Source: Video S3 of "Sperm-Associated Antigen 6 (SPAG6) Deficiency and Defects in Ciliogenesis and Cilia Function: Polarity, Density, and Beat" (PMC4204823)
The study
The authors examine ciliated epithelia of the trachea and brain in mice lacking SPAG6, a protein of the central apparatus of the "9+2" axoneme, and compare them with wild-type mice.

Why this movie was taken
It is the Spag6 knockout half of a pair; a separate movie shows a wild-type littermate. Trachea pieces from three-week-old mice were placed luminal side down on a coverslip in 37°C PBS containing some drops of blood, and viewed by differential interference contrast on an inverted microscope with a 100x oil objective. There is no fluorescent marker; contrast comes from the tissue itself. Single panel, labelled "Spag6 knockout". By the last frame, circles, arrows and a text label added by the authors mark three areas of cilia; these are not part of the specimen. Recording was at 30 frames per second; playback speed is not stated for this movie. There is no clock or scale bar in the frames supplied.

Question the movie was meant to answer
How do tracheal cilia move in the absence of SPAG6, within and between neighbouring areas?

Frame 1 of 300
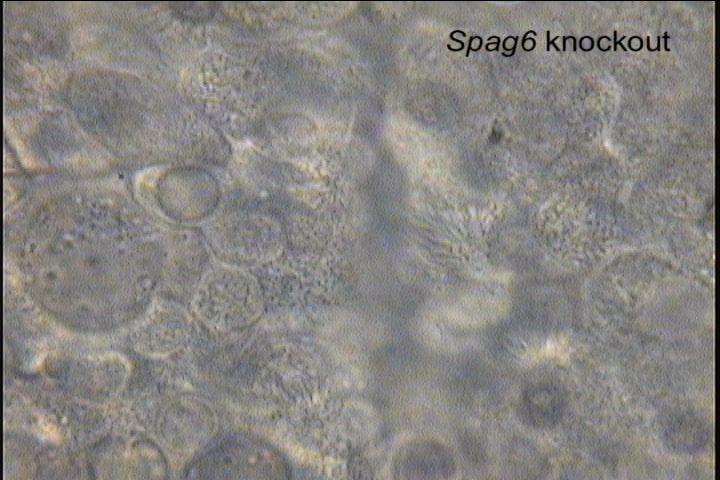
The tracheal lining is a mosaic of multiciliated and secretory cells, seen here from its luminal side without label. Each multiciliated cell normally carries a couple of hundred motile cilia. In each cilium, dynein arms slide nine outer microtubule doublets past one another, while the central pair, signalling through the radial spokes, helps determine which dyneins fire and when. That produces a bend with a power stroke and a recovery stroke. Basal bodies anchored in a common orientation, together with fluid coupling between cilia, align these strokes within and between cells, so mucus moves one way. SPAG6 belongs to the central apparatus, so its loss could disturb the bending of each cilium, the shared direction of beating, or both.

In this knockout tissue, cells still bear cilia: finely speckled patches are probably cilia viewed nearly end-on, and near the middle a tuft lies side-on as hair-like shafts. These shafts fan out rather than lying strictly parallel, though one instant cannot separate misorientation from different beat phases. Smooth, rounded profiles between the patches are probably bulging non-ciliated cells, with some perhaps detached or blood cells. A single frame says nothing yet about beating; comparing neighbouring patches over time will.

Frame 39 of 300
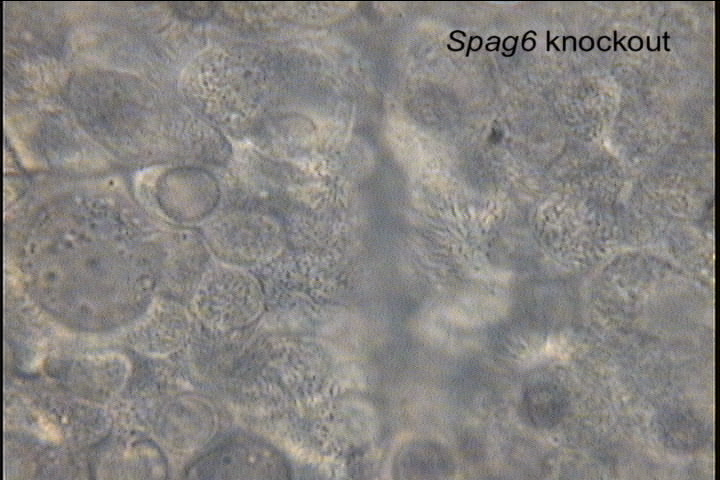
The cilia are motile without SPAG6, so their dyneins can probably still slide doublets and bend the axoneme. In the lower patch, short near-parallel shafts lose their alignment after about 0.4 s and regain it by about 1 s. The patch of tips just across the groove from the central tuft rearranges at least as strongly, while the tuft itself changes less, its longer shafts altering curvature. The rounded cell outlines hold their places meanwhile, so the cilia moved, not the tissue.

The motion is slow and irregular: shafts hold a posture over several frames and then switch, instead of cycling. For comparison, tracheal cilia of normal mice average about 19 beats per second at 37 °C (PMC9178357). The patches rearrange separately, with no wave of bending seen to pass between them, which fits poorly coordinated beating. Several other speckled surfaces stay almost still; they may carry immotile cilia, or may be non-ciliated cells with microvilli. A small free particle beside a round cell wanders without being steadily carried, a weak hint that flow is poor there.

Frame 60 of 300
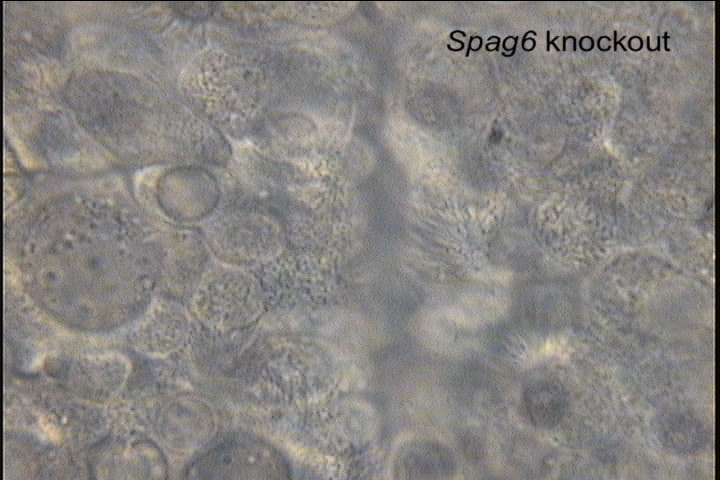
The knockout cilia keep bending without settling into a new arrangement, over about 0.7 s if playback matches the recording rate. In the lower patch, beside the out-of-focus groove, the shafts pass from short rows to a splayed brush, then to upright strands and finally a finer speckle. Bends are therefore still forming and relaxing, so the rows seen earlier were a passing posture, not a lasting realignment.

The central tuft behaves differently: its shafts flex, but the fan persists throughout. Beat phase alone is thus a weaker explanation for the splay. Divergent basal-body orientation could hold cilia at different angles, but so could a bulging or tilted cell surface at the groove's edge. The patch of tips across the groove rearranges as much as the lower patch, though its viewing angle hides the stroke. Frame by frame, the patches show no shared sweep. The small particle beside the round cell drifts a short way and leaves focus, which is too little to show directed flow.

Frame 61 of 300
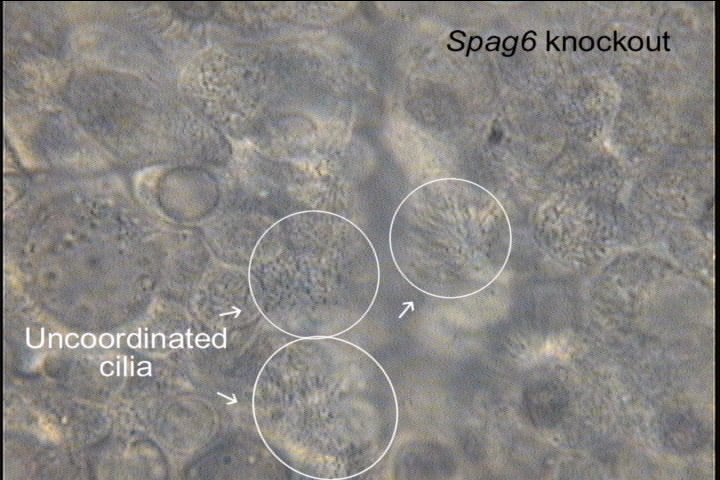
The three marked neighbouring patches hold their cilia in three different attitudes, the disorder the authors label "uncoordinated". The central tuft radiates like a fan, the patch across the groove shows mostly end-on tips, and the patch below it has short upright shafts that turn along its lower edge. Some of this reflects viewing angle, because the epithelium is uneven.

The tissue continues without a break as the marks appear, so this is an ordinary step of about 33 ms, and the cilia change little in it. The fan persists, modestly favouring a stable spread of cilium angles over beat phase alone. Probably neighbouring cells lack a shared stroke axis, through misaligned basal bodies or through poor central-pair control of dynein timing; these images cannot separate the two. In *Chlamydomonas*, loss of the SPAG6 relative PF16 paralyses flagella (PMC4231073), so the bending seen earlier suggests mouse tracheal cilia depend on it less strictly, perhaps because a second mouse gene encodes a very similar protein (PMC8834003).

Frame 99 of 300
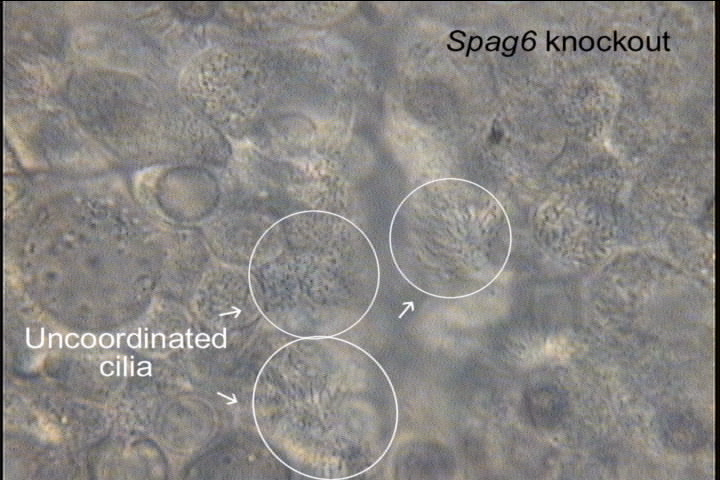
The knockout cilia keep bending inside each marked patch, and no sweep common to all three emerges over about 1.3 s at the recording rate. The lower patch's shafts pass from short rods through a finer speckle to strands radiating from the middle of the patch. The end-on patch rearranges just as much, but only in the part away from the round cells; the speckled surface in the rest of its circle is almost still. In the central tuft, the longer shafts flick to a new curvature just after the marks appear and then flex slowly, keeping the fan. Each moving group is therefore active, probably through its dyneins, but its bends stay local and come as separate switches of posture.

Radiating shafts now appear in two patches, which qualifies my earlier reading: a domed cell surface would splay cilia whichever way their basal bodies point, so a lasting fan is weak evidence for misaligned stroke axes. Poor phase coupling, misorientation, or both remain possible.

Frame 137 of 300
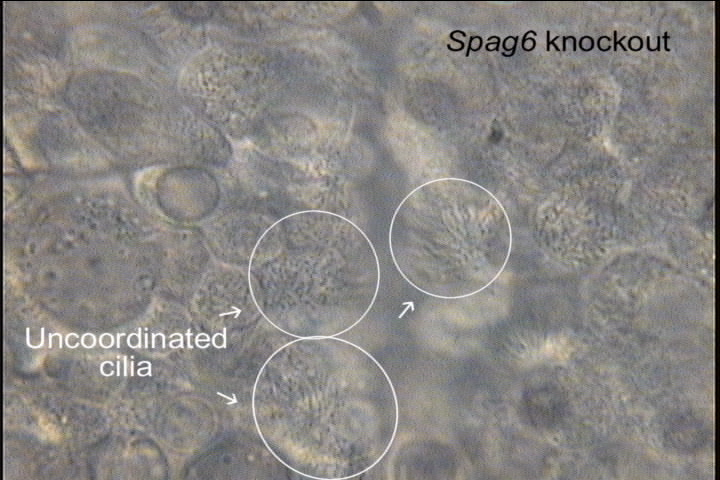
The knockout cilia go on changing posture without building any shared order, over a further 1.3 s or so at the recording rate. In the lower marked patch, the radiating strands break up into speckle and short rods, re-form, and end as a cluster of short, nearly parallel shafts in the middle of the patch. The rounded cell beside them keeps its outline, so the cilia are moving rather than the focus.

Because this radiating form comes and goes, a domed surface alone cannot explain it in the lower patch, and bending must contribute. The central tuft still flexes, more slowly, within a lasting fan, so cell shape or basal-body orientation remains possible there.

The end-on patch is at least as active, its dots and short streaks shifting one by one instead of moving together. Dynein-driven bending therefore seems to persist but to stay local and slow, with postures held over several frames, probably because beats are poorly switched and weakly coupled between cells.

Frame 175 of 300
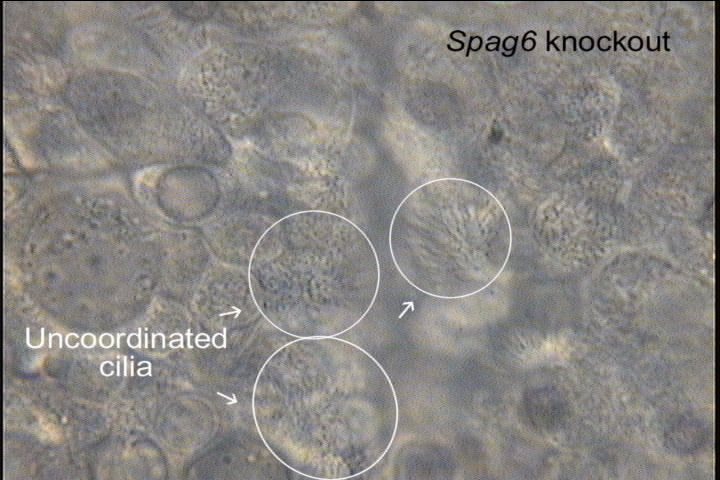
The cilia of the lower patch return to a similar posture instead of taking new ones at random. Their short, nearly parallel shafts break into speckle, re-form in the same part of the cell by mid-interval, and loosen again by the end. The rods reappear in nearly the same places, so they are probably the same anchored cilia coming back to a preferred tilt. Loss of SPAG6 need not abolish shared tilt within a small group, but individual shafts switch while others nearby hold still, so a shared tilt is not the same as beating together.

The other two patches do not follow these changes: the central tuft flexes slowly within its lasting fan, and the end-on patch rearranges at least as much as the lower one, with a few streaks at its groove-side edge. Coupling therefore looks weak both between cells and between adjacent shafts. The rounded cells keep steady outlines, so the loosening is ciliary.

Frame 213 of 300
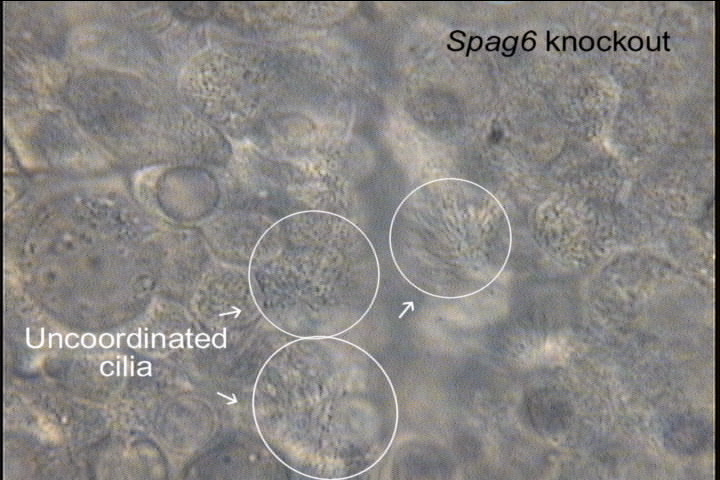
The knockout cilia keep bending over another 1.3 s or so without a common sweep, and the central tuft now shows most clearly how the disorder can arise within one patch. Its longer shafts, on the side facing the groove, shift between gently curved and straighter postures, with a burst of bending in the last 0.4 s, while the shorter shafts opposite stay tilted away from them and hardly move. Both sets keep converging on the same base, so bending changes their shape but not their divergence. These cilia probably differ in resting tilt or stroke axis, although a curved surface, or two adjoining cells, could produce the same fan.

The lower patch starts loosened, gathers short, roughly aligned shafts about 0.4 s in, loosens slightly and is aligned again at the end, which supports a shared tilt there. The end-on patch rearranges as much, dot by dot, without following these changes. Slow strokes along such different axes would probably add up to weak net flow.

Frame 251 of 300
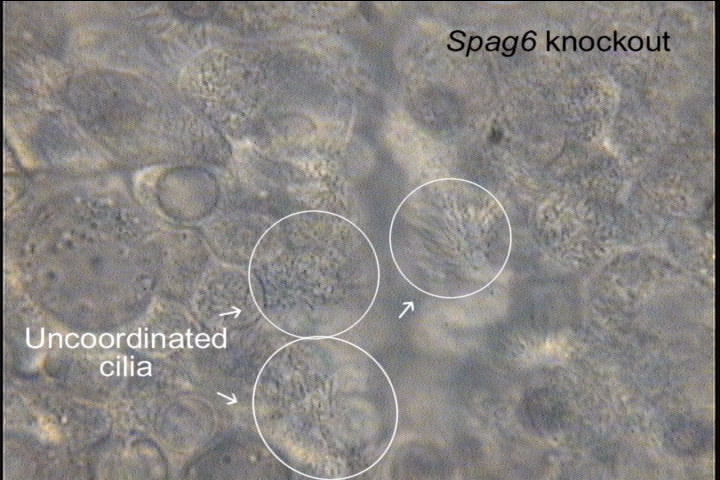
The lower patch's cilia gather and disperse again, which strengthens the case that neighbours there share a preferred tilt. Over roughly 1.3 s at the recording rate, their shafts draw into a row of short, nearly parallel rods by mid-interval, the best aligned posture so far, break into fine speckle, and partly re-form as a cluster of strands by the end. The row returns at irregular times and is held for several tenths of a second, so it is a posture the cilia settle into, not one phase of a regular beat.

As that row forms, the end-on patch also shows short rods along part of its surface, though most of it remains dots. Movements in the two patches are otherwise unrelated, so this is probably chance overlap and not coupling through the fluid. The central tuft only flexes within its fan. Without SPAG6, dynein-driven bending thus probably continues, slowly, while order is confined to the tilt of small groups and movement is not shared between cells.

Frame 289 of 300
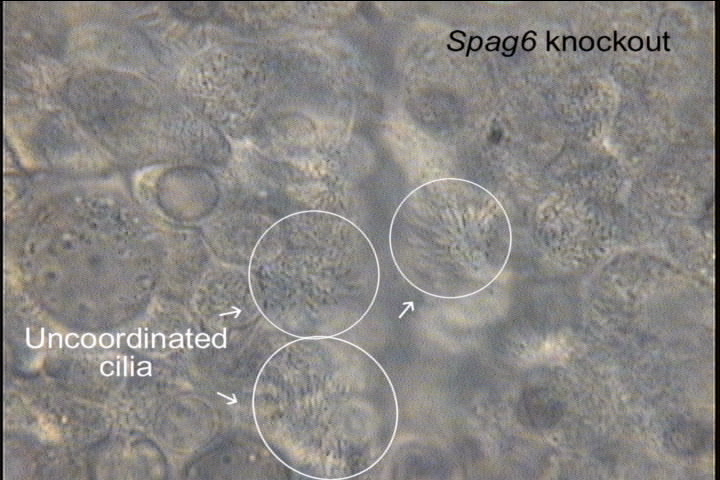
The knockout cilia are still bending near the end of the movie, and order still appears only within small groups. In the lower patch, splayed shafts break into speckle and radiating strands in the quickest rearrangement of the interval, then form a row of short, nearly parallel rods about 0.6 s in. The row bends and loosens but stays recognisable to the end. Its rods stand where earlier rows stood, so the same anchored cilia probably keep a shared tilt and return to it after disturbance.

The end-on patch has its own burst of rearrangement shortly after the lower patch's, too isolated a coincidence to show coupling, and ends with a few curved shafts reaching toward the groove. The central tuft flexes within its fan. Dyneins therefore probably still bend these axonemes without SPAG6, but in slow, irregular switches of posture, and coordination between cells appears to fail. Poor beat timing and misaligned basal bodies both remain possible.

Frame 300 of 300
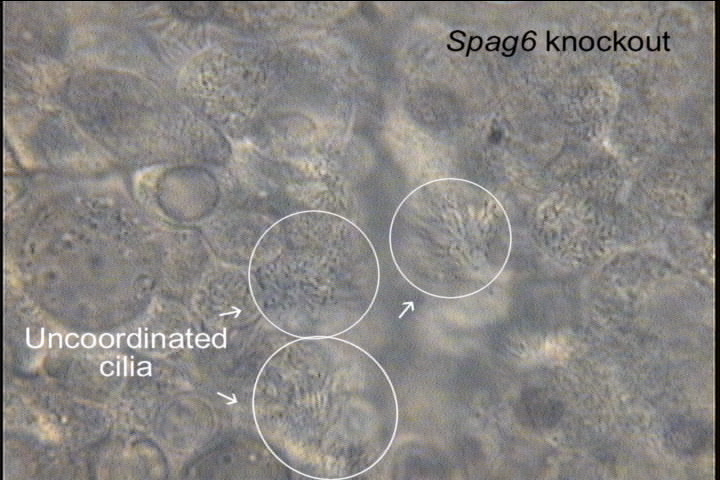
The knockout cilia end the movie still bending, but in small steps, with no stroke shared by the three marked patches. Over the last 0.4 s or so at the recording rate, the lower patch keeps its row of short shafts, which loosens slightly and then tightens into upright rods. The central tuft flexes within its fan, and the end-on patch keeps rearranging its tips, at least as much as the lower patch does.

The shafts barely change posture between consecutive frames, although each frame is a new image and the shafts are not blurred out. The active knockout patches needed about 0.2 to 0.4 s to rearrange by half, whereas wild-type littermate cilia in the companion movie change as much within one or two frames. Fast unseen strokes are therefore unlikely, and the bending is slow and irregular.

Dyneins thus probably still bend axonemes without SPAG6, but their switching is probably poorly timed, leaving a shared tilt in places without coupled movement. Misaligned basal bodies could also contribute, which this movie cannot settle.

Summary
Tracheal cilia bend when dyneins slide outer doublets, with central-pair signals shaping which dyneins act and when. Aligned basal bodies and fluid coupling normally turn many strokes into directed mucus flow. In this knockout tissue, cilia in the three marked patches moved throughout the roughly 10 s of video (if playback matches recording), so SPAG6 is probably not essential for dynein-driven bending here. The motion was slow: shafts held a posture for several frames or longer, then switched.

From 0 to 2 s, the central tuft flexed while staying splayed, and the lower patch lost and regained its short rows. The marks at 2 s interrupt nothing. From 2 to 10 s, the lower patch gathered into short, nearly parallel shafts and dispersed at irregular times, as at about 4.5 and 7.7 s; its last row formed near 9 s and persisted to the end. The end-on patch rearranged at least as much, and the central fan least. No sweep common to the three patches emerged.

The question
Without SPAG6, tracheal cilia move, but slowly and independently. Patches took 0.2 to 0.4 s to rearrange by half, whereas wild-type littermate cilia in the companion movie change as much within one or two frames (about 0.03 to 0.07 s), and over more of the tissue. Between areas, movements were unrelated. Within areas, movement was shared only over about one shaft spacing. Static order varied: the central shafts diverge (frames 61, 137, 251, 300), while the lower patch forms temporary parallel groups (frames 137, 233 and 300).

This supports the authors' "uncoordinated" label and adds that beating is slow. Flow is not tested well here, but companion movies show blood cells moving along wild-type trachea and staying in place on knockout trachea. Wild-type beats are too fast to count reliably at 30 frames per second, and viewing angle hides stroke axes. The stills cannot separate misaligned basal bodies from poor dynein timing.

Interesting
1. Tilt is shared where movement is not. The lower patch's row returns at nearly the same places, probably the same anchored cilia, yet single shafts switch while others nearby hold still. Confidence is moderate for this and low for its cause. Tracking shafts at 200 or more frames per second, with basal-foot directions mapped in the same cells by electron microscopy, would test it. In the middle ear of *Spag6*-deficient mice, basal feet point at random, possibly as a consequence of abnormal beating and flow (PMC4231073).

2. The central fan outlasts its bending. Its cilia may differ in resting tilt or basal-body orientation, although a domed surface or two adjoining cells would look similar. Confidence is high that the fan persists and low in misorientation. Optical sectioning of the cell surface, with basal-body labelling, could decide.

3. Bending is slow and comes in holds and switches, perhaps because a defective central pair times dynein switching poorly. Confidence is high for the slowness in these patches and low for the mechanism. High-speed side-view recordings of knockout and wild-type cilia would measure frequency and amplitude. Other speckled surfaces stayed almost still; staining for cilia would show whether they bear immotile cilia or are non-ciliated.

